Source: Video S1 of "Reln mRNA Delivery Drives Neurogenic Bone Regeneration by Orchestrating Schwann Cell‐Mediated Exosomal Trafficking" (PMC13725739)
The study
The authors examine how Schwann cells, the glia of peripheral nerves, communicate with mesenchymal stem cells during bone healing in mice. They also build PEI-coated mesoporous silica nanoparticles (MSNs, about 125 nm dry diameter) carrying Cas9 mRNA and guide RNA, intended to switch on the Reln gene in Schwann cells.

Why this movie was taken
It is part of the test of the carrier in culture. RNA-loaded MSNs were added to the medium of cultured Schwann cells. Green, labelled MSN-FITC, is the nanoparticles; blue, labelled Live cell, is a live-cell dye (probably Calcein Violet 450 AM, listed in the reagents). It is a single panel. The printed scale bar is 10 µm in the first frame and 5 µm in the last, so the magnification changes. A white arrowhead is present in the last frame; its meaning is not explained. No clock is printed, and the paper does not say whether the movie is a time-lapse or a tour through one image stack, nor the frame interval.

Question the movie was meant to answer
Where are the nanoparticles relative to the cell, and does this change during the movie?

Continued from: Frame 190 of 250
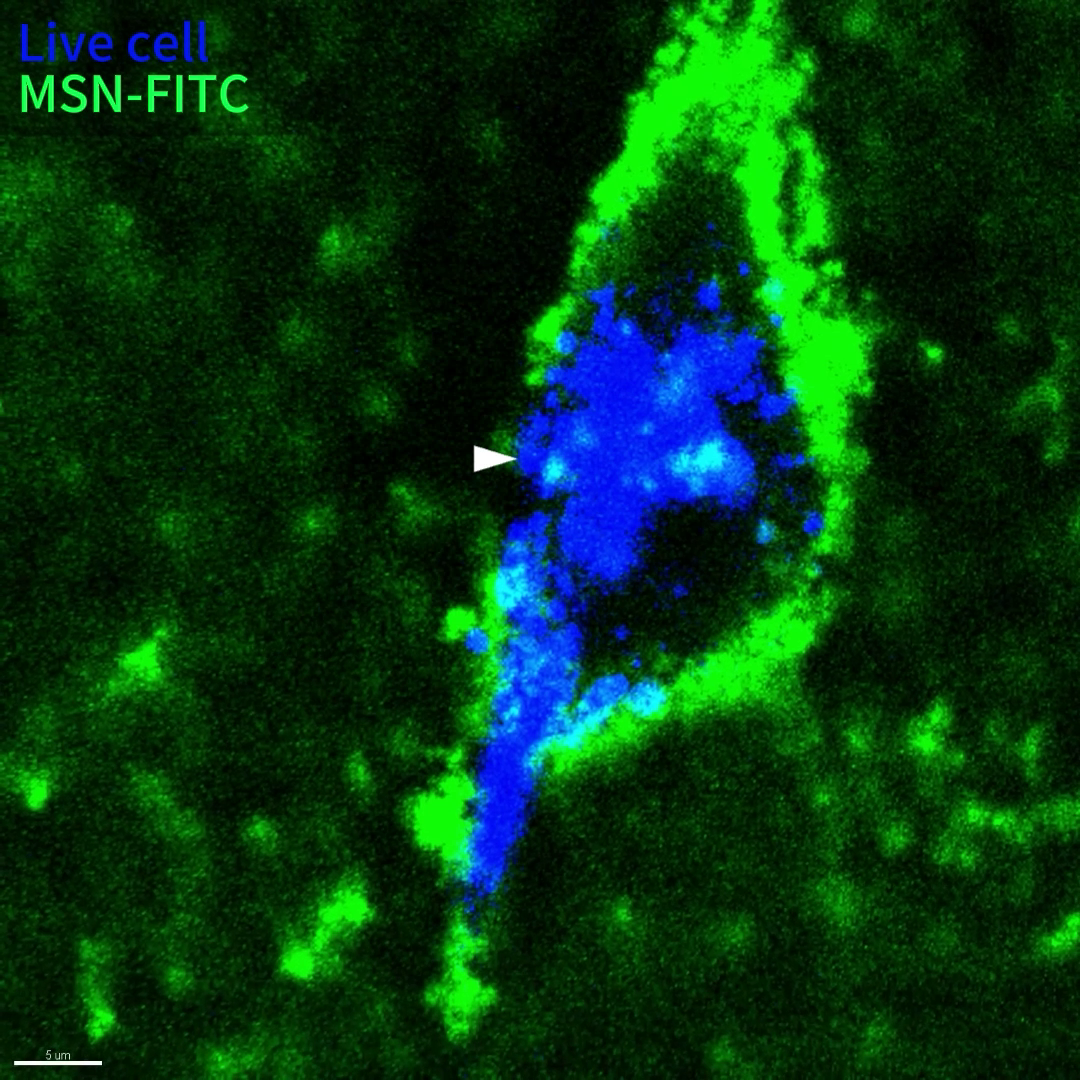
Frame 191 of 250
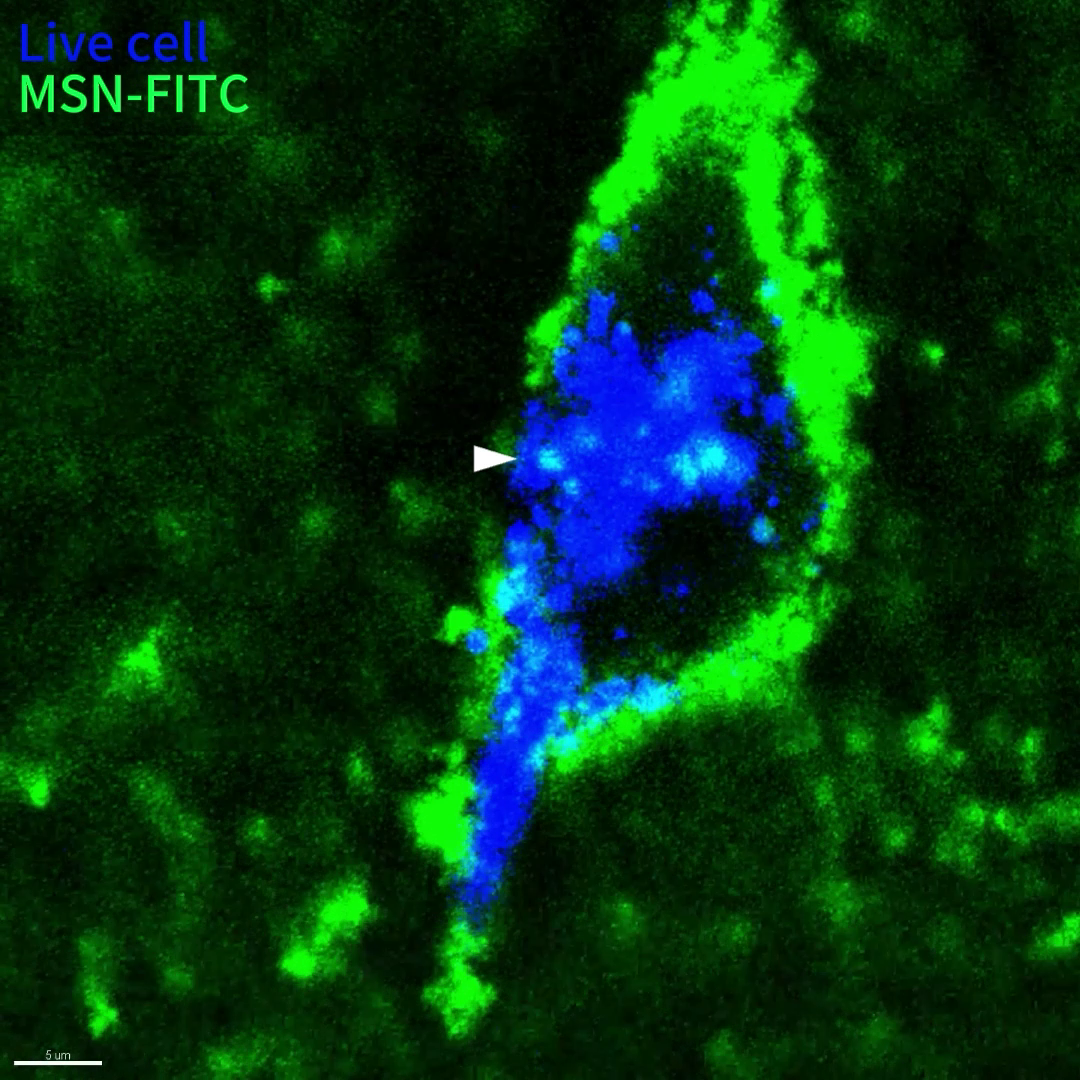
The Schwann cell's vesicles move again beneath a fixed MSN-FITC coat, another real time step. The marked double-signal spot shifts about 0.6 µm toward the broad end and slightly outward, keeping both signals with dye still on its outer side. This fits carriers in a mobile vesicle but shows no net inward transport. The spot now lines up with the arrowhead, so the offset I noted earlier was probably early repositioning for this moment.

A smaller double-signal spot appears about 2 µm away, toward the process. It could be a vesicle splitting off, but one entering the focal plane would look the same. Dye partly refills the gap there, and dye fingers re-form toward the broad end, whereas the double-signal body beside the hollow barely moves, consistent with tethering.

About 17 µm outside the cell, a compact MSN-FITC spot newly appears, probably a carrier cluster drifting into view, suggesting that some carriers remain free to bind.

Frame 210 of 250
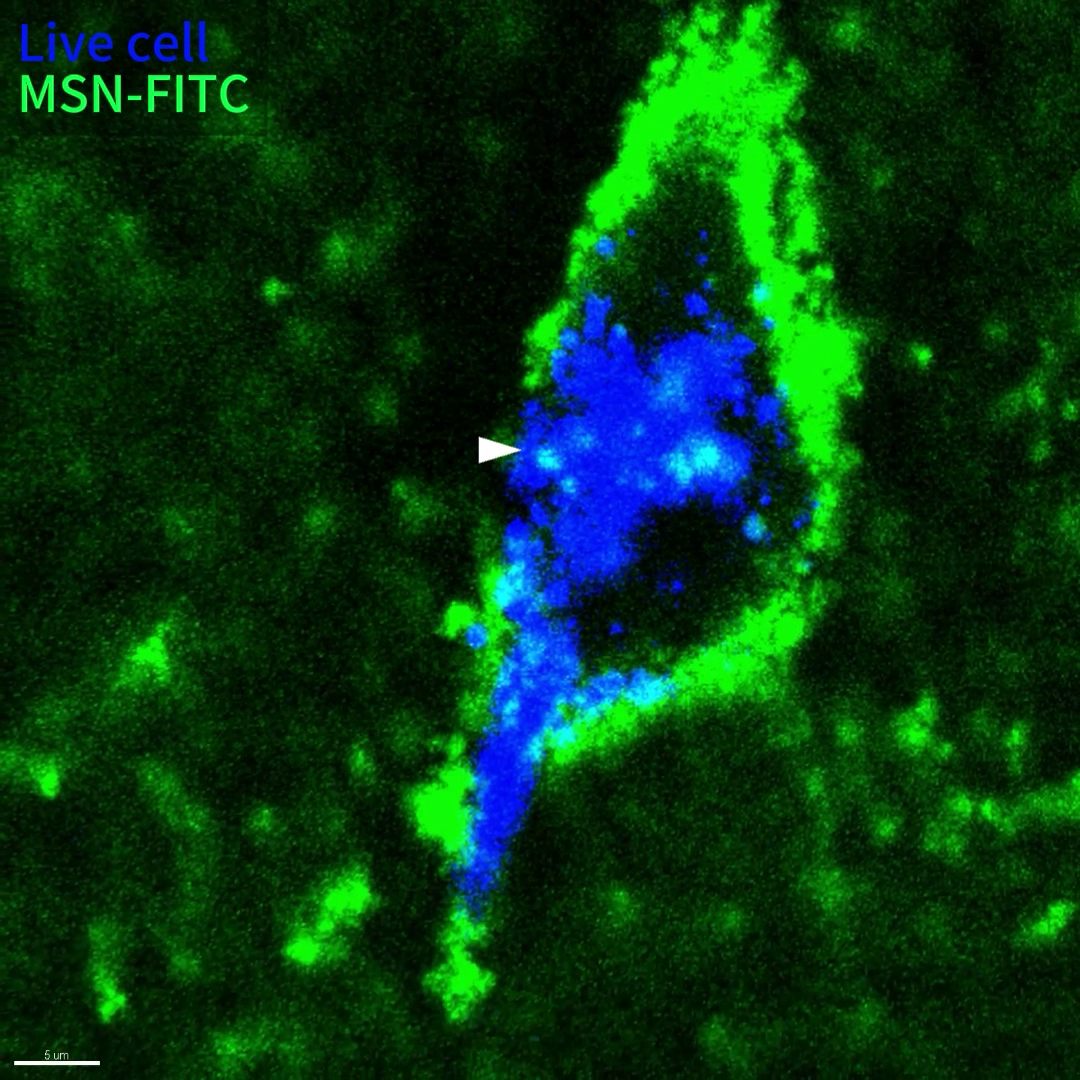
The Schwann cell shows no further vesicle movement or carrier uptake. The dye bodies, both double-signal spots near the thinly coated flank and the MSN-FITC coat keep their arrangement, as does the outlying carrier spot, while the roughly 3% shrinkage matches a slight zoom-out. Another recorded moment is apparently being held. The arrowhead's late shift of about 0.5 µm toward the broad end is therefore not vesicle transport, and may again anticipate the next step.

The held view suggests that carriers associated with the dye-rich region lie at several depths. The marked spot is compact, whereas a paler patch about 3 µm across, between the hollow and the broad end, carries diffuse MSN-FITC, as carriers above or below the focal plane would look. A loose group of lightly loaded vesicles is also possible. Carriers at different depths would make it easy for a moving vesicle to fade or reappear, so the smaller spot beside the marked one still cannot be called a product of vesicle splitting.

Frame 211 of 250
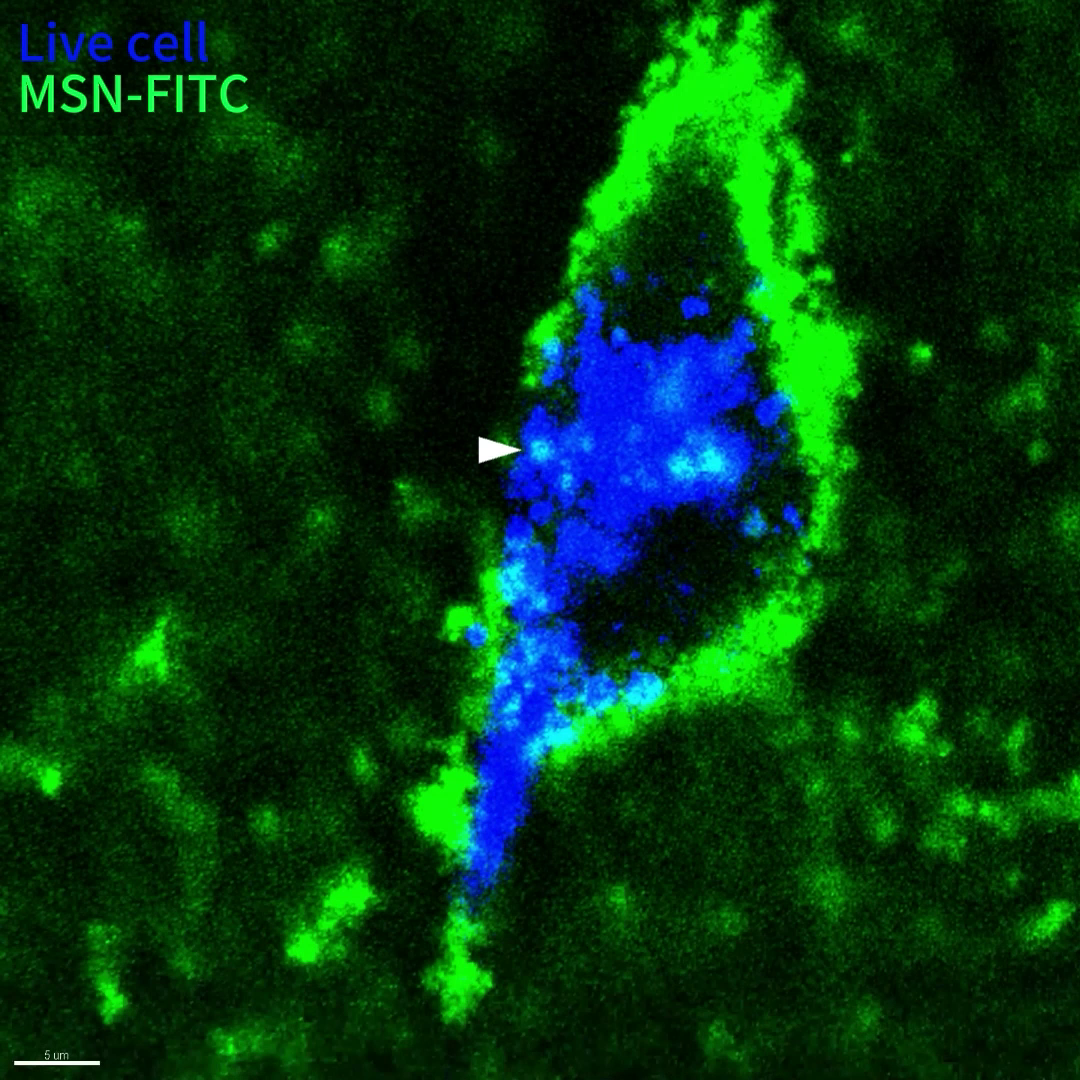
The Schwann cell's vesicles move again beneath a nearly unchanged MSN-FITC coat, another real time step. The marked double-signal spot shifts about 0.7 µm toward the broad end and slightly outward, its third successive step that way if it is one body. Directed motor transport would fit, but it brings carriers no deeper. MSN-FITC there now looks slightly weaker, with dye around it, as for carriers in a vesicle partly leaving focus. Its smaller neighbour moves the same way by only about 0.3 µm, so the gap widens to about 2.3 µm; they are not rigidly joined, but that does not show they split.

At the base of the process, the double-signal strip resolves into two rounded bodies 1–2 µm across against the coat's inner face. This strengthens the case for carrier-loaded vesicles there, though overlap with the coat remains possible. On the thin flank, dye bodies again press on the coat patch, so contact recurs without visible carrier transfer. The outlying carrier spot is gone from its place and a dimmer one lies about 3 µm away, as if one free cluster had drifted.

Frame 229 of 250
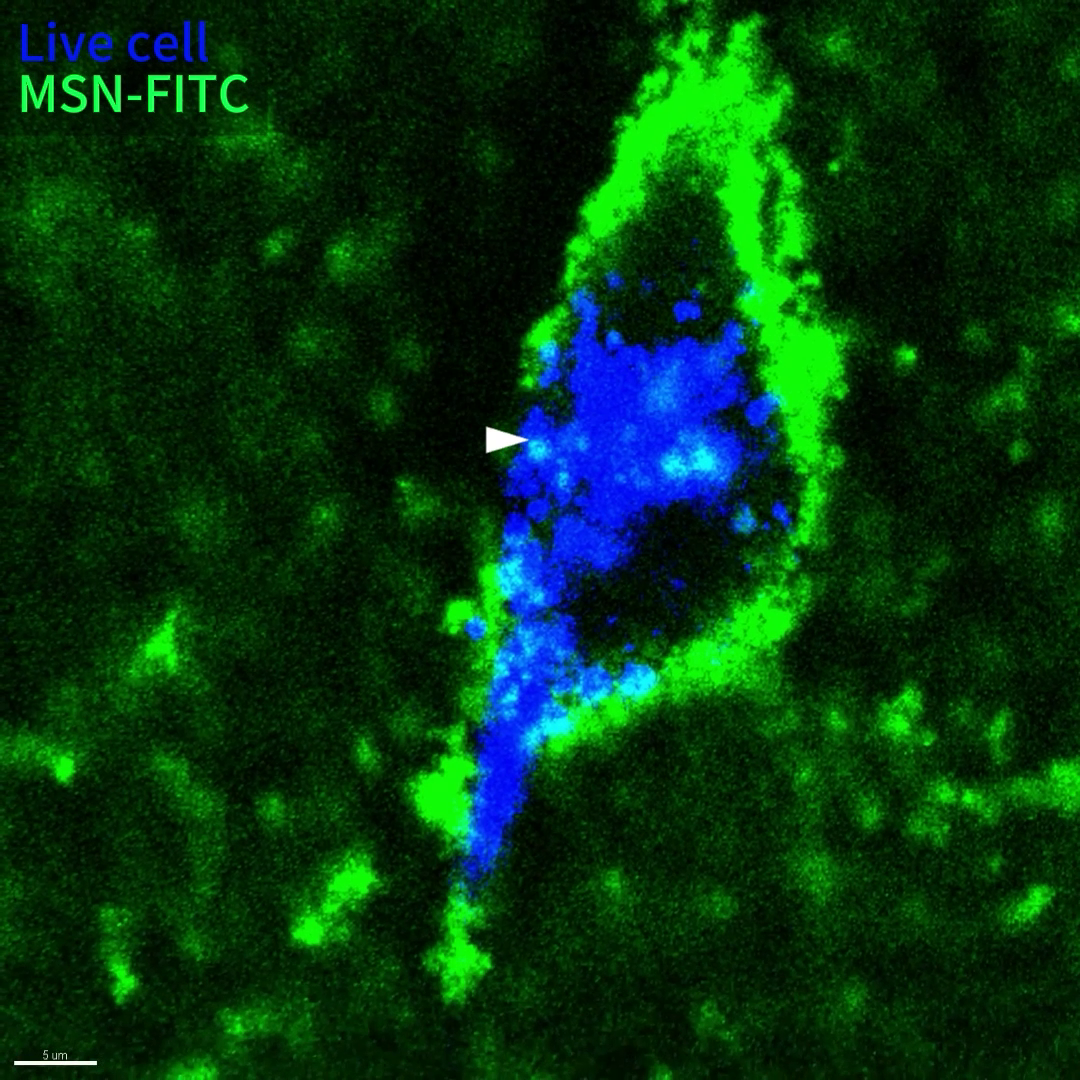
The Schwann cell shows no further vesicle movement or carrier uptake. The dye bodies, the marked double-signal spot and the MSN-FITC coat keep their arrangement, and the roughly 3% shrinkage matches the scale bar, so another recorded moment is apparently being held. The arrowhead's late shift of under 1 µm, inward and toward the broad end, is again not vesicle transport.

The held view refines the largest double-signal patch, bordering the hollow. Its MSN-FITC is concentrated in two adjoining lobes, each roughly 1.5 µm across, surrounded by dye-rich material with much less carrier signal. This could be two carrier-loaded endosomes or lysosomes lying together, perhaps docked or fusing, although no fusion is seen. Each lobe is far larger than one 125 nm particle, even allowing for optical blur, so each probably holds many carriers. Two clumps above or below the cell could look similar, and neither arrangement would show that RNA has escaped into the cytosol.

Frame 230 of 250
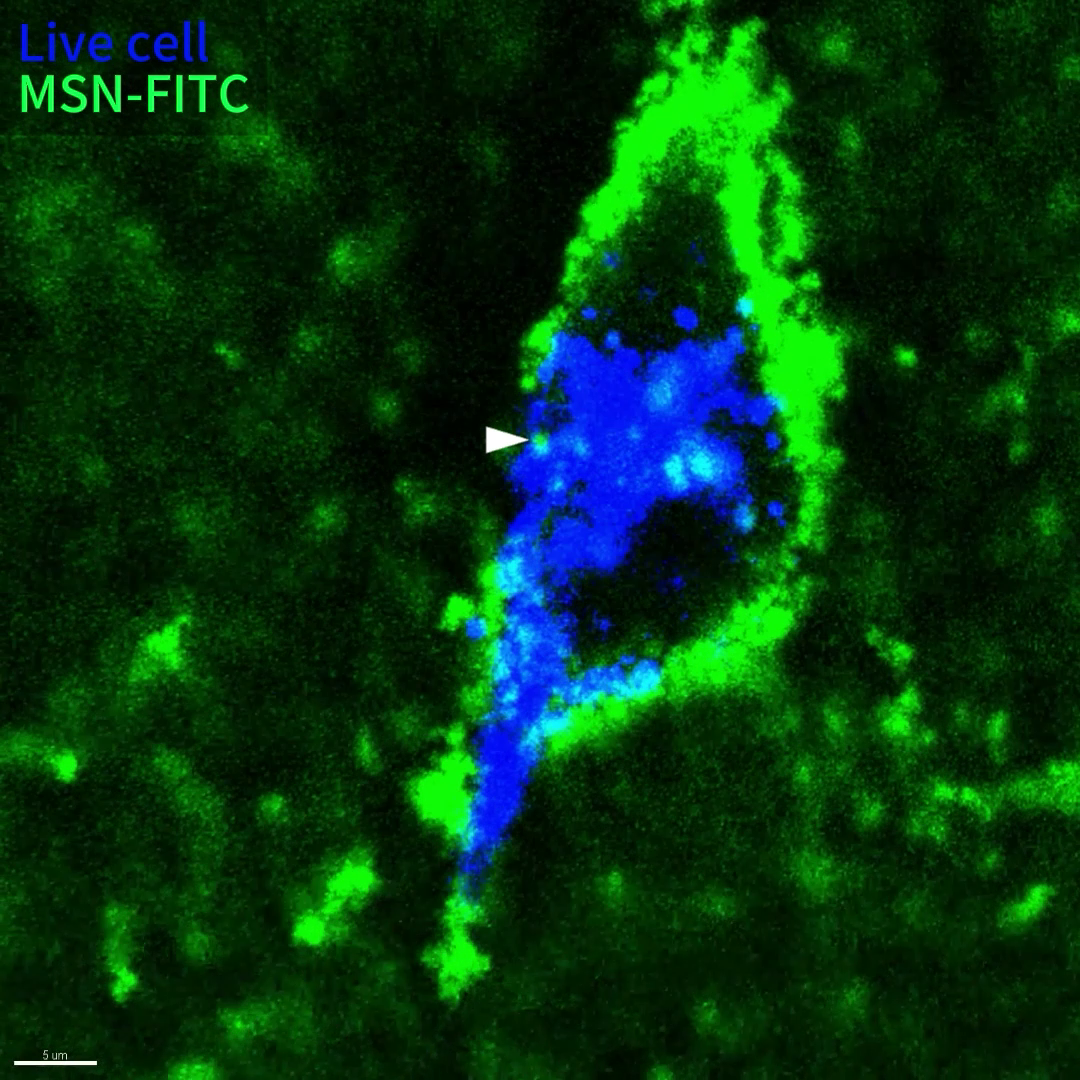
The Schwann cell's vesicles rearrange again beneath a nearly unchanged MSN-FITC coat, another real time step. The marked spot moves less than 0.5 µm, so its run toward the broad end does not clearly continue. It turns compact and carrier-rich as dye thins around its outer side, so the dye-bearing layer I cited as favouring an internal vesicle was not stable. Carriers in a vesicle beside shifting dye bodies would fit, but so would a cluster in a membrane pocket.

The two carrier-rich lobes by the hollow each shift by only about 0.2 µm. They stay about 1.7 µm apart with a slightly clearer dip between them, which suits neighbouring, perhaps docked vesicles and gives no support to fusion. The two rounded bodies at the base of the process become a granular strip, so they may be changing vesicle groupings, although focus could contribute. The body beside the hollow still holds its place.

Small MSN-FITC spots newly appear outside the cell, probably drifting clusters. No carrier visibly enters.

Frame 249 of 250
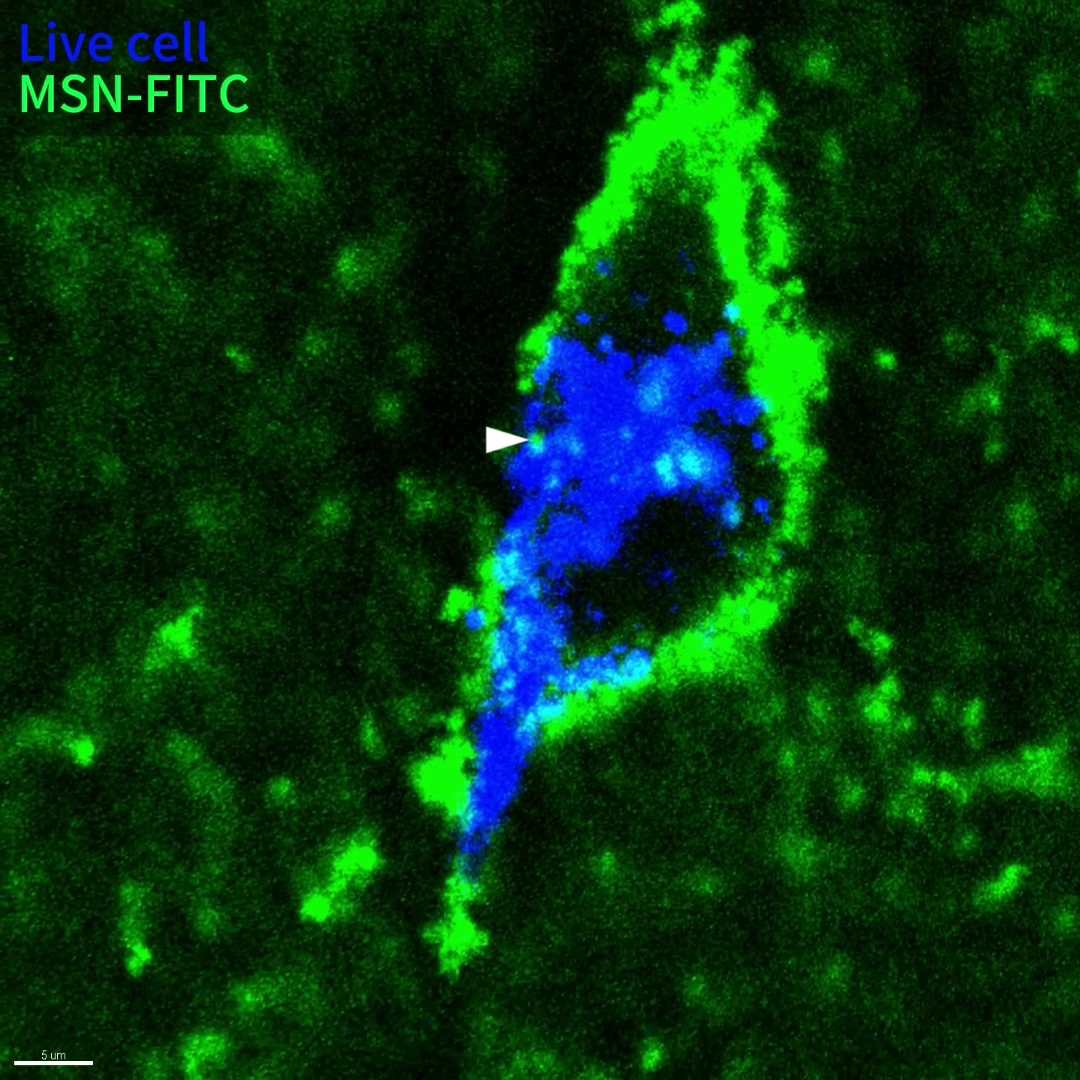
The Schwann cell shows no further vesicle movement or carrier uptake. The dye bodies, the marked spot, the two carrier-rich lobes and the MSN-FITC coat keep their arrangement, and the roughly 5% shrinkage matches the scale bar, so this recorded moment is apparently being held.

Across the movie so far, most cell-associated carriers stay at the cell boundary while dye-filled bodies rearrange beneath them. The clumps on the dish keep the same pattern and sharpness however far apart the moments are, whereas the dye pattern drifts steadily away from its start, so time rather than focus best explains the steps. MSN-FITC within the central dye region shows no clear rise, so there is no net accumulation. The persistent double-signal bodies by the hollow are the best candidates for carriers already in endosomes or lysosomes. The marked spot shifts, fades and returns without sustained inward travel, so a vesicle or a membrane pocket would fit.

Binding is therefore well supported and internalisation plausible, but no entry event is seen. RNA escape and Reln activation were not probed.

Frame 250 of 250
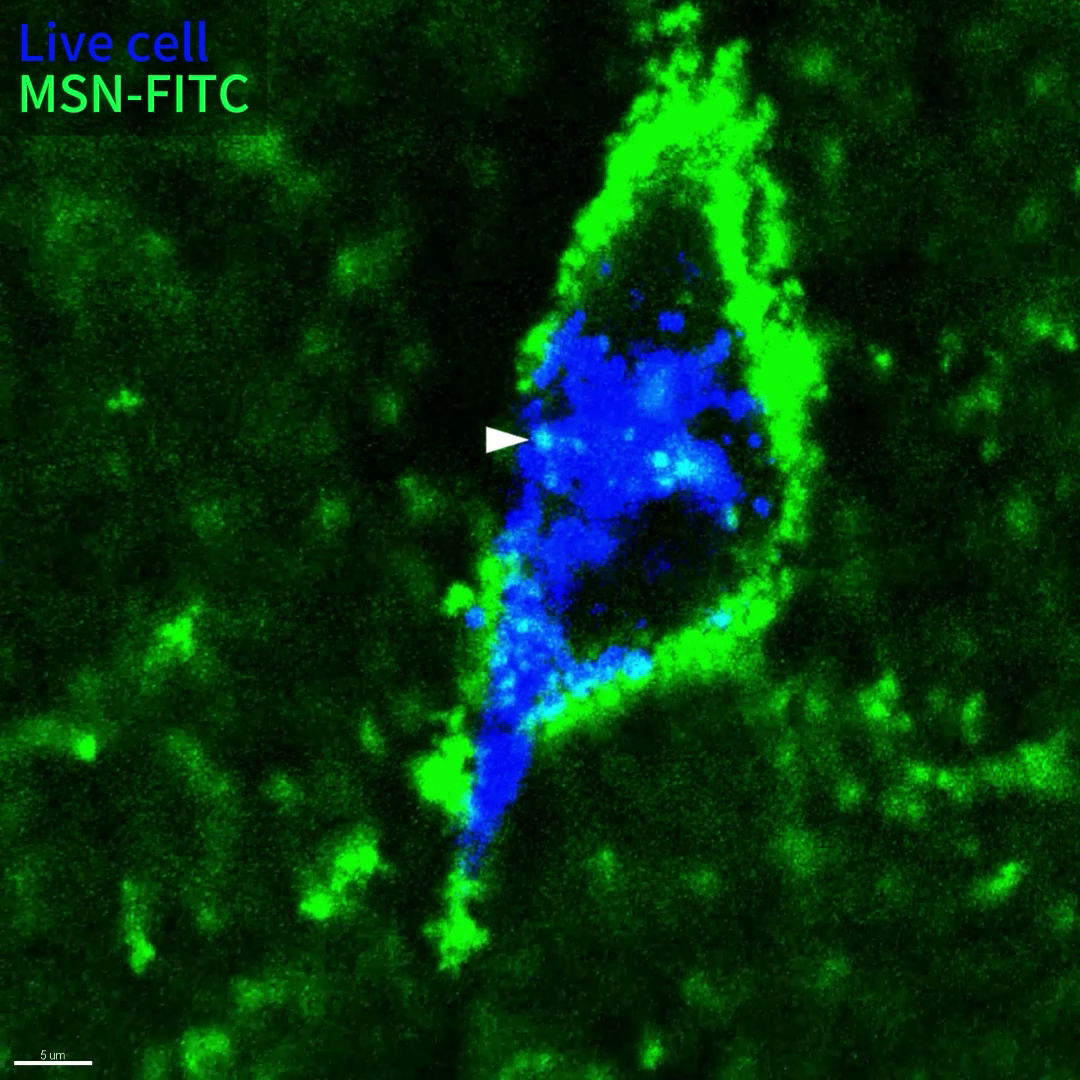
The Schwann cell's vesicles rearrange once more beneath a nearly unchanged MSN-FITC coat. The marked spot shifts by only about 0.5 µm, mainly inward, and changes from carrier-rich to strongly double-labelled. A carrier-loaded vesicle meeting or overlapping a dye-filled organelle could do this, but so could a small focal change; a single step this size is not sustained inward transport.

Of the two lobes by the hollow, one becomes compact and the other more diffuse, as separate vesicles at different depths might, again without evidence of fusion. The body beside the hollow persists, now with less dye relative to MSN-FITC. Across the hollow, a double-signal spot about 1 µm wide becomes clearer within the thick coat, probably a dye body pressing on bound carriers. Outside, several carrier spots appear or vanish, consistent with loose clusters. Internalisation remains plausible, but entry is still unseen.

